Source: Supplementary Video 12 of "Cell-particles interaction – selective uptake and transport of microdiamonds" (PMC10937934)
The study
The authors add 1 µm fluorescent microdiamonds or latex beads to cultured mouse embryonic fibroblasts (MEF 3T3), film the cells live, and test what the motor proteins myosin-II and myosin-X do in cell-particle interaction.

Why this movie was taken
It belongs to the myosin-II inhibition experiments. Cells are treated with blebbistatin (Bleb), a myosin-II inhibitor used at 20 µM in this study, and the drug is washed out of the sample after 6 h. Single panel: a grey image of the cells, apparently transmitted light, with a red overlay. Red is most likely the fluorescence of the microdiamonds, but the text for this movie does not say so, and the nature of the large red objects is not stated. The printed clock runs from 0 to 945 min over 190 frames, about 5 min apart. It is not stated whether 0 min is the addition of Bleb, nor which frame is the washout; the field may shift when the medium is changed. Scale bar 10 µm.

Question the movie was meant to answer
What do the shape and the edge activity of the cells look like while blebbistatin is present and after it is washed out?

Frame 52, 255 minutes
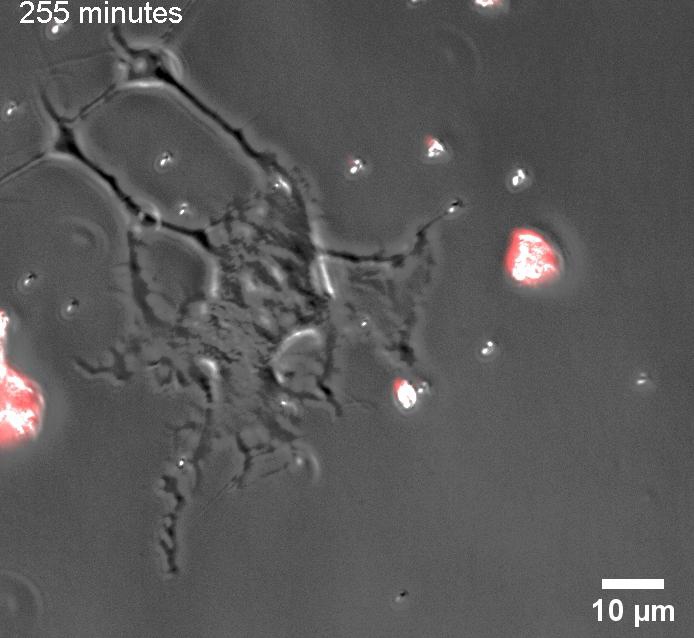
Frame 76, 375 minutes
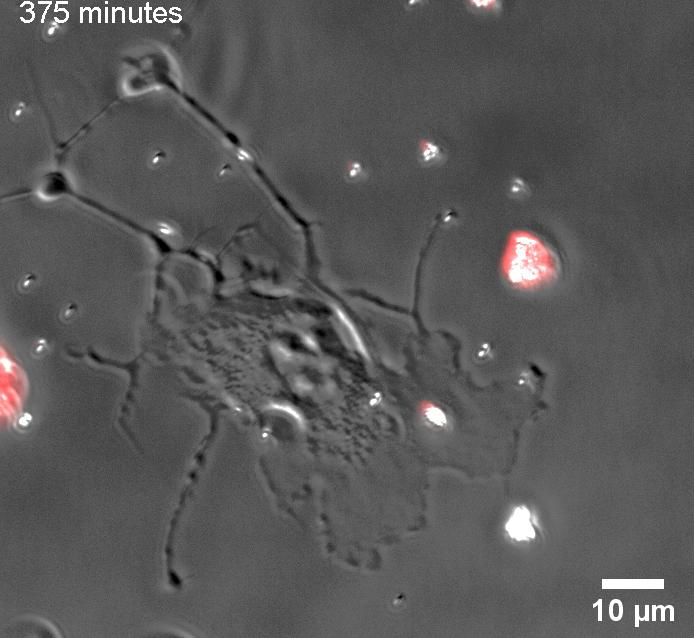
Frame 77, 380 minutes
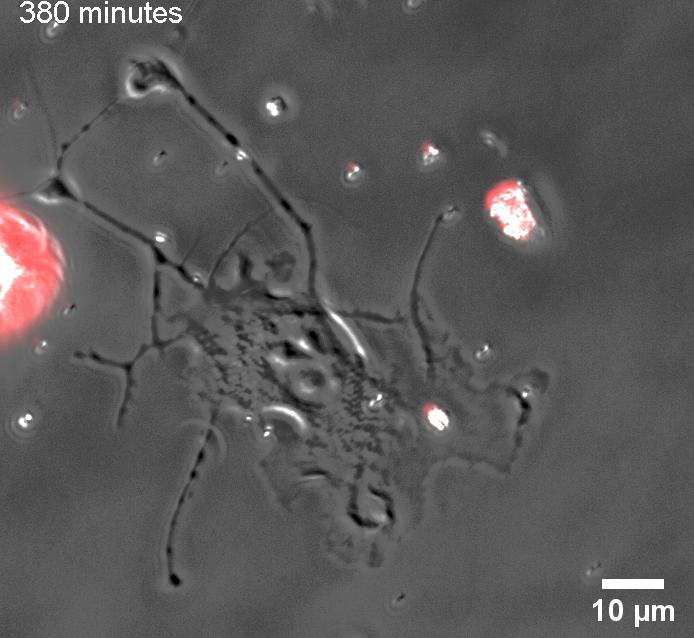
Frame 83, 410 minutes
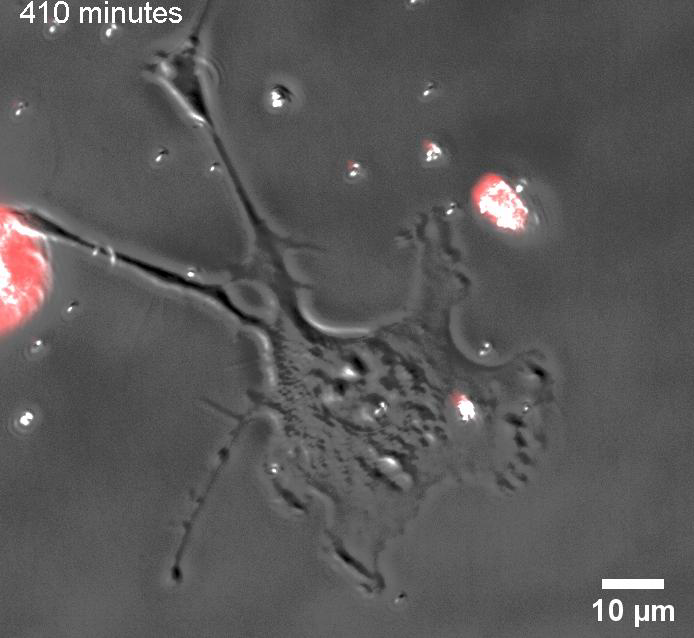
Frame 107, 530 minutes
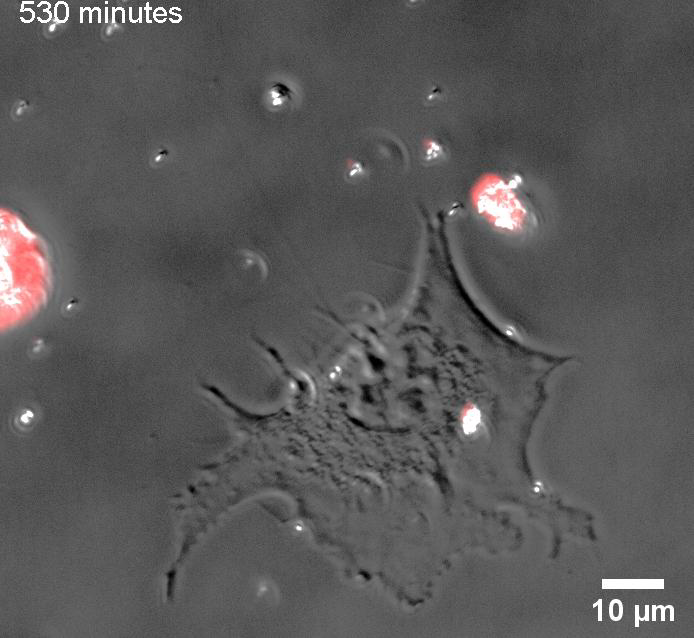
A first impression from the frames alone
A process reaches a pre-settled small particle, and its tip seems to stay pinned there across the probable washout. A small particle lies at this spot from about 50 min, before the cell arrives. A thin process reaches it at roughly 160-215 min. The tip then stays at nearly the same place while the process widens, tension rises at 370-380 min and the other tails let go. It becomes a corner of the polygon and retracts only after about 610 min. The cell may be using a substrate-stuck particle as an anchor that resists recovered contractility. The notes treat adhesion only generically. Alternatives are coincidence, an ordinary focal adhesion beside the particle, or attachment to the aggregate that lies close by after 380 min.

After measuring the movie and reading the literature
Cell corner outlasts the particle beside it
In one cell, a process stayed for hours beside a tiny particle, but the particle came loose about 50 minutes before the process let go, so the particle was probably not what held it at the end.

A fibroblast under blebbistatin sends a thin process to a small settled particle. After the drug is washed out, the process becomes a corner of the recovered, polygonal cell. The first reader asked whether the particle anchors it against recovered contraction. There is one such event, in one cell. The deciding tests, dwell times over many cells and adhesion markers, could not be run.

The co-location is real. The particle appears at 30 min, before the cell. Contact comes at 135-140 min, earlier than stated. From about 200 to 380 min the process ends right at it, and the particle moves by a median of only 0.4 µm. Supplementary Fig. 8 labels the washout at 360 min. By 385 min a lamellipodium fills the process; the site becomes a corner that starts to retract at 610-615 min.

The anchor reading does not hold for the final hold. The particle was not firmly fixed: within about 10 min of being overlapped by the cell it moved about 1.7 µm, while two neighbours shifted about 3 px or less. By 540-560 min the corner ended about 1.7 µm short of the particle's centre. At 565 min another floating body arrives, and from then on the particle wanders to and from the aggregate, seemingly on a thin, slack thread from the corner. The corner stays another 45-50 min. When it retracts, faint fibres still reach about its old position, with the particle elsewhere.

Bare tips in the same cell are mixed. One tail tip without a particle stays within about 2.5 µm for about 270 min across washout and never retracts. A short bare branch lets go within about 45 min of washout. So a particle is not needed for a long hold, but two tips cannot say whether it helps.

What is seen is the order of events: particle loose first, corner later. That an ordinary adhesion to the dish held the corner is inferred. The nearest opened paper, PMC3396643, describes fast lamellipodial recovery, focal complexes and concave arcs after blebbistatin washout. PMC4167701 describes filopodial adhesions that mature as the lamellipodium advances and retracts. PMC6689027 shows weaker tip-bead adhesion when myosin II is impaired. The source paper reports processes finding particles under blebbistatin and tails retracting after washout, without analysing anchoring.

Whether the particle influenced where the adhesion first formed, or helped before 565 min, stays open. No other movie is described as a washout. I score this low: a real co-location with an ordinary explanation.

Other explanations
1. The particle is a substrate-stuck anchor that resists recovered contractility. About 7%. For: co-location for about 7 h, little particle movement from 205 to 560 min, and a bare branch that let go sooner. Against: the particle shifts on contact and leaves before the corner does, and one bare tip holds longer. This is against anchoring at the end; anchoring at 360-400 min is not directly excluded.

2. The particle seeded or templated an adhesion that later worked without it. About 20%; compatible with the best explanation. For: tip and corner lay within about 2 µm of the particle. Against: a bare tip forms a hold at least as long. One case, no marker.

3. Attachment to the red aggregate, directly or through the particle. About 6%. For: the particle touches the aggregate in some of frames 117-122, and threads seem to run there. Against: the site was held from about 200 min, before the aggregate moved close; the thread is curved and the particle moves to and fro, which suggests slack.

4. Losing the particle weakened the site and caused the retraction. About 10%. For: retraction follows release by 45-50 min. Against: no immediate recoil; other arms had been retracting; n is 1.

5. Drift, splicing or tracker error. Under 3%. Neighbours were used as reference and the release was checked by eye.

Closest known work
Nearest: PMC3396643 (opened, keyword passages). Blebbistatin washout in REF52 fibroblasts: lamellipodia and focal complexes recover quickly, focal complexes form along filopodial bundles, concave actin arcs appear. Same: the burst of lamellipodium along the old process and the concave-edged shape. Differs: no particles, minutes rather than hours. Left as new: only the order of events in one cell, particle loose first and corner later.

PMC10937934 (source; opened in part). Same: processes reach settled particles under Bleb; a fixed-length tail carries a particle-bearing vesicle. Differs: no anchoring or release analysed.

PMC4167701 (opened, abstract and introduction passages). Adhesions along filopodia mature where the nearby lamellipodium advances and retracts. Same: a plausible account of a thin process becoming a firm corner after frame 78. Differs: filopodium scale, no particles, no washout.

PMC6689027 (opened, keyword passages). Pulling on filopodia with fibronectin beads: with myosin II impaired, most tips detach from the bead and do so sooner; some pulls leave a membrane tether. Same: tip, bead, tether. Differs: trapped, ligand-coated beads.

PMC10920918, PMC10397319 (search abstracts only): background on retraction fibres and integrins.

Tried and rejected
Tests the anchor claim needs and that could not be run: dwell times of particle tips against bare tips in many cells across washout (one washout movie, few tips); imaging of adhesion proteins and myosin-X at the tip (no such channel).

- A fixed-window bright centroid was contaminated by debris and neighbours (e.g. frame 72); replaced by template matching and a background-subtracted centroid.
- Template correlation falls to about 0.6 or below by frame 119 and lower after; later particle positions come from viewing, and the identity of the wandering body after frame 122 is inferred.
- The automatic corner finder misfires on ruffles before about frame 105 and on the residual thread at some later frames; positions there rest on viewed frames.
- The bare-tail finder gave outliers at frames 80, 86 and 110; checked by eye in a check.
- Video 6 and Video 8 show dwelling with and without particles, but neither has a washout or a clean retraction test.

